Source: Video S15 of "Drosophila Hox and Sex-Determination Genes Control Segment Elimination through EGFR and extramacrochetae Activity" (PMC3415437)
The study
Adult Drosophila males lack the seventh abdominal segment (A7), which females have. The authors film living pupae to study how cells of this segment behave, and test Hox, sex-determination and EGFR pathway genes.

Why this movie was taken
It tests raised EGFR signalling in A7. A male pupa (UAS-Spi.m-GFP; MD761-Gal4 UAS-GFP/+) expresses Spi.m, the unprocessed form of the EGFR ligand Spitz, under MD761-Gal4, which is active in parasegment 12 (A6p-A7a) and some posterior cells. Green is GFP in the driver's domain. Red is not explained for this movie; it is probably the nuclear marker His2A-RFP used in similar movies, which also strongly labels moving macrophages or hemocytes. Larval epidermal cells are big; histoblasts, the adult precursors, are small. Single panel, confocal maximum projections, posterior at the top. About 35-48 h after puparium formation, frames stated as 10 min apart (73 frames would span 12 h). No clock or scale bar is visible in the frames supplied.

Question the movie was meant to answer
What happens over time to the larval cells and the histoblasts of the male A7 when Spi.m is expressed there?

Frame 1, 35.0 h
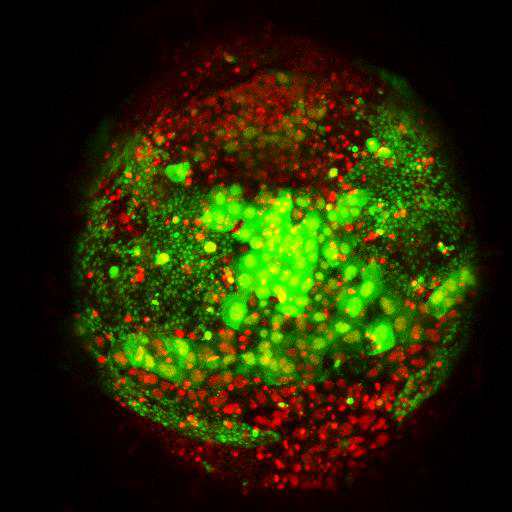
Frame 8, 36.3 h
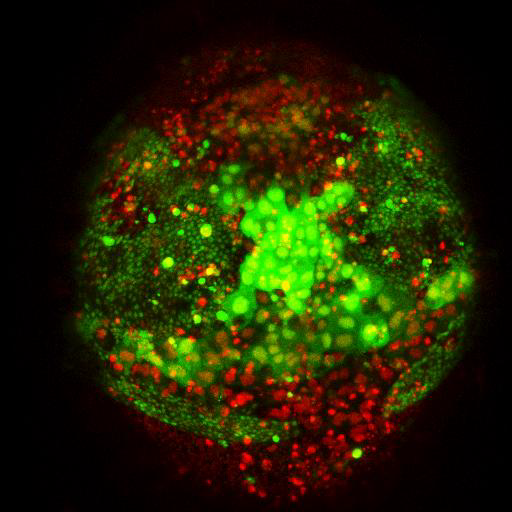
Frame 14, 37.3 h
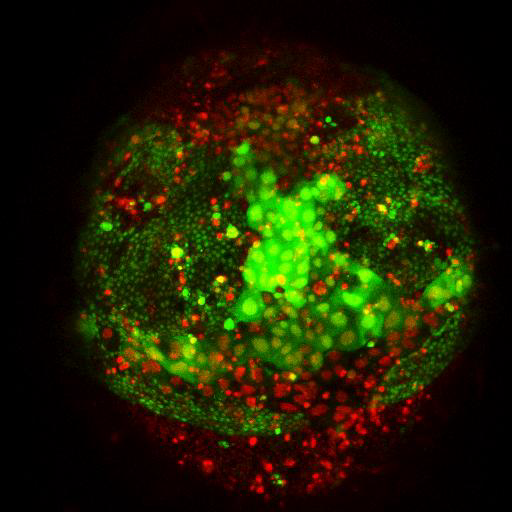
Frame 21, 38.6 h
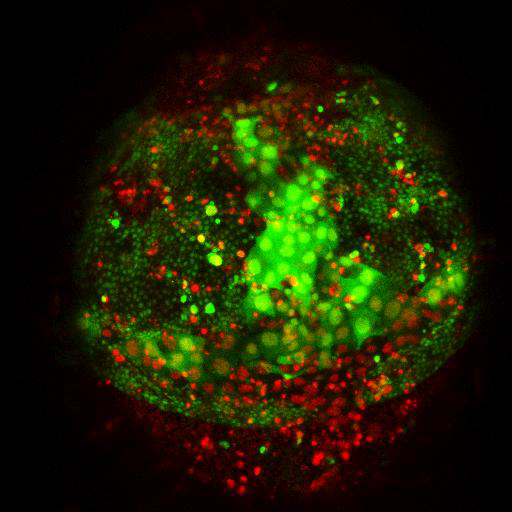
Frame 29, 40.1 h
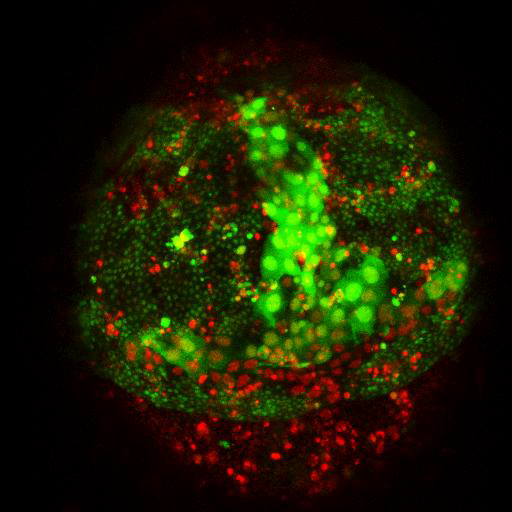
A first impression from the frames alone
One RFP-labelled body and its gap stay at the same place in the larval sheet for the whole movie. Frames: a small GFP-free notch with a strongly RFP-labelled body beside it is already present at the anterior margin of the core at 35.0 h. A similar pair can be followed at matching positions among the same larval neighbours through about 38-41 h, the near-closure at about 41.7-42.4 h, the hole from about 43.8 h and the last frame. This extends the earlier notes, which began the story near 40 h. Most other RFP-bright bodies change position between sampled frames. Inference: a hemocyte parked for 13 h would be odd, so a fixed structure is worth considering, such as a sensory organ, muscle attachment, stalled dying larval cell or non-driver cell. It could act as a defect that the sheet closes over and then reopens around. Identity is tracked through sampled frames only.

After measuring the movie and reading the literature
One bright cell rides a larval sheet throughout
In one fly pupa a single bright nucleus, possibly a blood cell, could be followed for about 12 hours travelling with the shrinking larval skin, next to a dark spot that changed sides and nearly closed midway.

Two decisive tests cannot be run here: a hemocyte or junction marker with the z-stack, to say what the body is and where it lies, and hemocyte depletion, to say whether it matters. What follows is therefore one tracked event.

While the male A7 larval epidermis shrinks under Spi.m, one His2A-RFP-bright body travels with it. Of 48 such bodies in the larval core at frame 1, it is the only one that a flow-corrected linker carries through all 73 frames. The same path is recovered backwards, and chance occupancy of neighbouring sites is 9%. The claim has a weak stretch: between frames 21 and 44 the link needs steps above 5 px, and linkers without flow correction lost it at a tie that is settled by the rival's presence one frame earlier. The body moves about 69 px posteriorly, the nearby sheet about 61 px, and ring points advected without using the body path end nearby, with a 12 px spread. So it is carried by the sheet. Projection cannot say whether it is in it or under it.

The gap is less secure. A dark patch accompanies the body early, nearly closes around frame 38 and is clear again from frame 44, but it is anterior to the body before and posterior after. One gap reopening and a new gap forming are both possible. Its red signal exceeds larval cytoplasm and approaches that of a neighbouring driver-negative nucleus, and S8 has a larger notch with dim red nuclei. A small driver-negative cell or debris-filled space would do.

A stuck hemocyte is my best guess, about 50%. Its brightness fits, and in uncrowded frames its size is ordinary, 71 v 61 px. In S7, 6 of 179 bodies pass a 5 h test, two of them clearly RFP-only and nearly still. Against it, S12 has 0 of 179 whole-movie survivors, and GFP over the body is high early, which leaves a compact nucleus within the sheet at about 30%. A sensory organ or muscle attachment has no positive evidence. The body-plus-gap pair was seen in 0 of 4 other movies, none measured for gaps.

The paper shows stills of this movie in Figure 5C and the same genotype earlier in Figure 1K; neither marks it. The nearest opened paper, PMC3863427, describes sessile hemocytes on larval integument that mobilise at puparium formation. A late, sheet-borne dwell is what remains new, with n=1.

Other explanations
(1) Compact nucleus of a stalled dying larval cell, or of a driver-negative cell in the sheet, about 30%. For: moves with the sheet; high green signal over it early. Against: no fragmentation for 12 h; moves from the posterior to the anterior side of the gap. (2) Fixed structure such as a sensory organ or muscle attachment, about 8%. For: carried by the sheet. Against: not seen at this site in 4 other movies; shifts relative to the gap. No marker, so not excluded. (3) Two or more bodies in turn, about 10%. For: track breaks between frames 21 and 44 with a 5 px limit; 10-min sampling. Against: flow-corrected and reversible chain, 9% chance occupancy. (4) Deeper layer moving independently, about 2%: motion matches the sheet, but a body in a deeper layer carried along with it is not excluded. (5) Display or splice artefact: not supported, continuous in every frame.

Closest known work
Nearest opened: PMC3863427 (passages): larval hemocytes are sessile on the integument in patches and become motile at puparium formation. Same: hemocyte attachment to epidermis. Left as new: one candidate, carried ~12 h by a retained larval sheet at 35-48 h. PMC13615693 (opened, passages): larval cells are extruded basally and engulfed by circulating haemocytes (citing Ninov 2007); larval cells can persist in midline clumps and gaps form when Hippo signalling is changed. Differs: no parked body in a gap in passages read. PMC6101747 (opened, passages): migratory hemocytes tracked in pupal wings; differs in tissue and stage, no such dwell in passages read. PMC4359741 and PMC5537569 (abstracts only): larval sessile hemocyte adhesion.

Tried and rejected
Wrong crop scale first showed another notch (fixed). A loose threshold jumped to a larval nucleus at frame 22 (fixed). Linking without flow lost every body before the end, including this one; flow-corrected linking recovers it at 6.1 and 7 px but not 5 px. Other long tracks (58, 47, 43 frames) did not show one stable body on re-following with a greedy follower. The size argument for a non-hemocyte (88 v 43 px) was dropped after a check. S3 analysis crashed.

